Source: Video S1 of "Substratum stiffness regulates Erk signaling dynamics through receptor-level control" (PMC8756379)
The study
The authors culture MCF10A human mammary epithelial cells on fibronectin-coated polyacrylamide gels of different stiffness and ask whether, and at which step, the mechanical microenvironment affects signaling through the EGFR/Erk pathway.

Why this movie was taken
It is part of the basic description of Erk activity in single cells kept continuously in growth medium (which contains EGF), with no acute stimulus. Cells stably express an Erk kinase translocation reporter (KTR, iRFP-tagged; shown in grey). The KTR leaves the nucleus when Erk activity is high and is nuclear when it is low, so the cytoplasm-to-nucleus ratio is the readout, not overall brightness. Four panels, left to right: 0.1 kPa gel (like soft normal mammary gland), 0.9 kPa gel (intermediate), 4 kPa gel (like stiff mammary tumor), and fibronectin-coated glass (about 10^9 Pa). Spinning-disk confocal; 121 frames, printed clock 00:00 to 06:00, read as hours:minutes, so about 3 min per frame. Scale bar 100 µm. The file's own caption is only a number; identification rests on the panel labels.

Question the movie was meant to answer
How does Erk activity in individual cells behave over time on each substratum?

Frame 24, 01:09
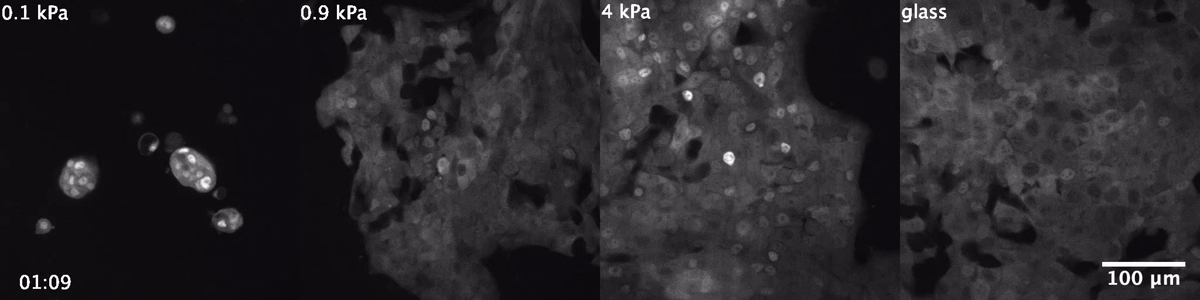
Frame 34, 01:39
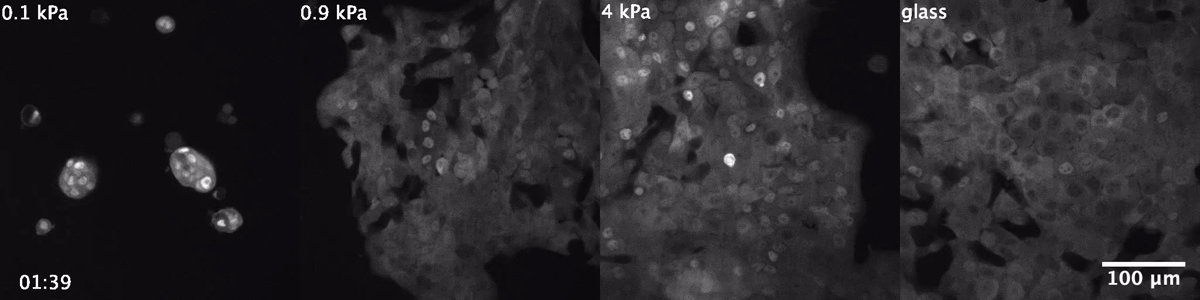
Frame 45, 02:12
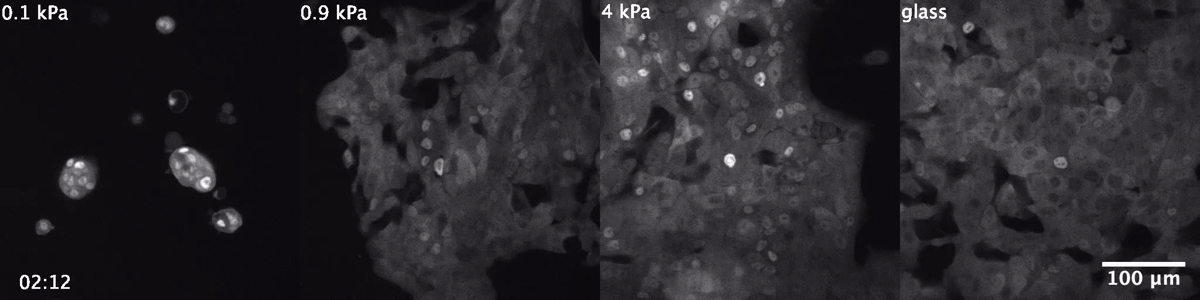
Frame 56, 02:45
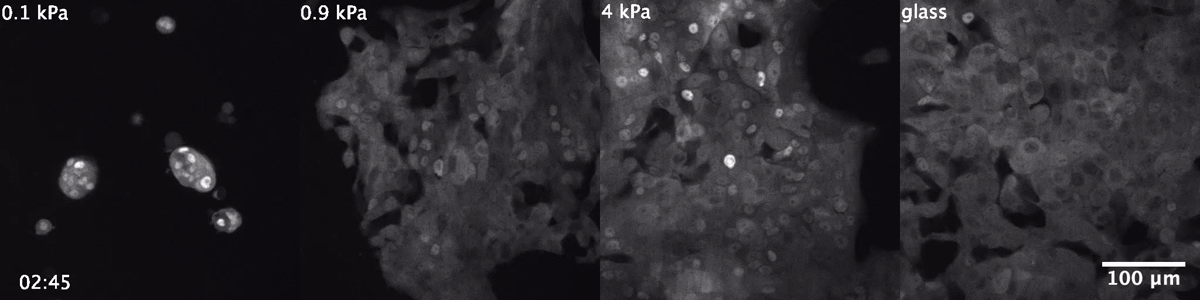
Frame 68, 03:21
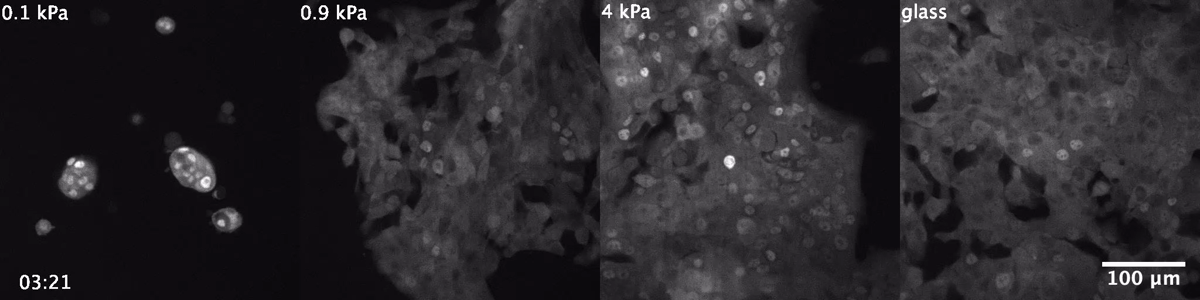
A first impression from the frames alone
Erk may recur at a similar interval of about 60-100 min on three very different substrata. Seen: the glass nucleus peaks at about 02:06, 03:15, 04:30 and 05:30. The 4 kPa nucleus dims at about 00:54, 02:36 and 03:48. The third 0.9 kPa column nucleus dims at about 01:03, 02:30 and 05:48. Most intervals are about 60-100 min despite a huge range of stiffness; the last 0.9 kPa interval is longer. Inference: the feedback clock may be intrinsic, with the substratum setting the level Erk rests at or the share of cells that pulse. Only three selected cells support this, so chance is a serious alternative.

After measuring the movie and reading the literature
Erk pulses recur irregularly; no shared clock shown
The three cells picked by the first reader do switch Erk on and off several times, but across 42 hand-screened cell tracks only 21 of 49 gaps between pulses fall near the proposed 60-100 minutes, and random fluctuation without any clock gives a similar typical gap, so a shared Erk timer is not shown (though one used by only some cells cannot be excluded).

Missing tests first: there is no Erk-inhibited control trace, no nuclear marker and no recording beyond 6 hours, and no valid 0.1 kPa control was obtained. Mechanism is untested.

MCF10A cells in EGF-containing medium show Erk switching as dimming (on) and brightening (off) of the reporter in the nucleus. The first reader followed three nuclei and suggested a common interval of 60-100 minutes. Eight of the ten event times are found by the detector; the last 0.9 kPa dimming is in a second tracking run, and the glass event at 04:30 is by eye only. The 4 kPa nucleus is matched by timing alone. On 0.9 kPa an event at frame 78 was missed, which explains the long gap. Glass times are low-Erk moments, the others high-Erk ones.

The rule does not extend to the other cells. In 42 screened tracks (at most 41 distinct nuclei), gaps run from 30 to 240 minutes; 21 of 49 lie in the band. Medians are 81, 114 and 96 minutes on 0.9 kPa, 4 kPa and glass, neither shown to be the same nor shown to differ (p = 0.13). Averaged autocorrelation has no peak in 0 of 3 panels. A clock of modest jitter in every cell would have been found in 90-100% of simulations, but one carried by 30% of cells in only 10-70%, so that remains open.

Smooth noise without a clock gives a median gap of 90 minutes on each substratum. It fits 0.9 kPa and glass; 4 kPa cells pulse somewhat less often and at longer gaps than it predicts. That departs from this null but also from a shared 60-100-minute interval.

Several events coincide across panels, so I tested a shared cue: panel averages do not correlate. Close neighbours on 0.9 kPa do co-vary, partly through overlapping measurement areas and a duplicate track; after removing these it is suggestive only (3 of 4 pairs, P = 0.08; 9 of 14 on 4 kPa, P = 0.08).

Another movie's 4 kPa panel shows similarly scattered gaps in uncurated tracks.

The source already plots overlapping pulse counts for 0.9 kPa, 4 kPa and glass (Fig. 1H). Irregular MCF10A pulsing with gaps of 1-4 hours at low EGF is known (reviewed in PMC6387119), and fewer pulses on soft substrate is reported (PMC6220176).

Verdict: repeated events confirmed in the chosen cells; a shared clock is not supported, and for a minority of cells not excluded.

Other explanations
(1) Clock with a similar period on all substrata. For: three cells; one 0.9 kPa run of 72/81 min. Against: 0 of 3 autocorrelation peaks, although a clock of CV 0.15-0.30 in all cells would be found in 90-100% of runs. A clock in a minority (30%) of cells, or a noisy one on glass, is NOT excluded. About 12%.
(2) Common minimum gap with random firing: not separable from the favoured reading, because detector and reporter impose a minimum too; counted within it.
(3) Local cell-to-cell triggering: near pairs (<40 px) on 0.9 kPa correlate at r = 0.33, 8 of 9 positive, none of 150 independent-noise runs as high, but this includes a duplicate track and overlapping rings. With pairs kept at least 18 px apart: 0.9 kPa r = 0.23, 3 of 4 positive, P = 0.08; 4 kPa r = 0.14, 9 of 14 positive, P = 0.08; nucleus-only signal P = 0.08 and 0.04. Suggestive only; about 8% as the main source of timing.
(4) Shared imaging or medium cue: several low-Erk moments coincide near frames 41-45 and 65-66 across panels, and 7 of 29 low-Erk events on 0.9 kPa fall in frames 41-50. But panel means do not correlate (r = 0.24, 0.18, -0.24; P = 0.19, 0.31, 0.73) and whole-panel synchrony is within chance in 3 of 3 panels. About 2%.
(5) Tracking or neighbour swap: followed glass and 0.9 kPa nuclei are continuous in strips; about 3%.

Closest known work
Nearest opened: PMC8756379 (source): same cells and movie; overlapping pulse counts on 0.9 kPa, 4 kPa and glass are plotted, intervals are not seen.
PMC6387119 (review, opened): reports Albeck 2013, MCF10A pulses of 20-30 min separated by 1-4 h at low EGF, closer together at high EGF. Same cell line and a similar range of gaps; differs in plastic/glass and EGF dose rather than stiffness.
PMC8918804 (opened): cites Shankaran 2009, regular mammary-cell Erk oscillation with EGF-independent frequency, and calls pulsing in several other lines irregular. Constant frequency across dose, not stiffness.
PMC6220176 (opened): fewer Erk pulses on soft substrate at equal EGF; against stiffness-independent frequency.
PMC2824491 and PMC4151532: tried, not available.
Left as new: only the interval distributions and no-clock comparison in this one movie.

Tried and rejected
Automatic tracks (195/246/184) and the first filter contained voids, edges and texture. Some 4 kPa seeds were misplaced. The AR(1) null gave too many pulses; against it the data look more regular than chance (medians longer in 2 of 3 panels, fewer pulses in 3 of 3), so the smooth null is a choice that matters, and it fits 0.9 kPa and glass better than 4 kPa. The first synchrony run returned nothing and was redone. My first report said neighbours differ in timing and so a shared cue was unlikely; that had not been tested and is replaced by checks.

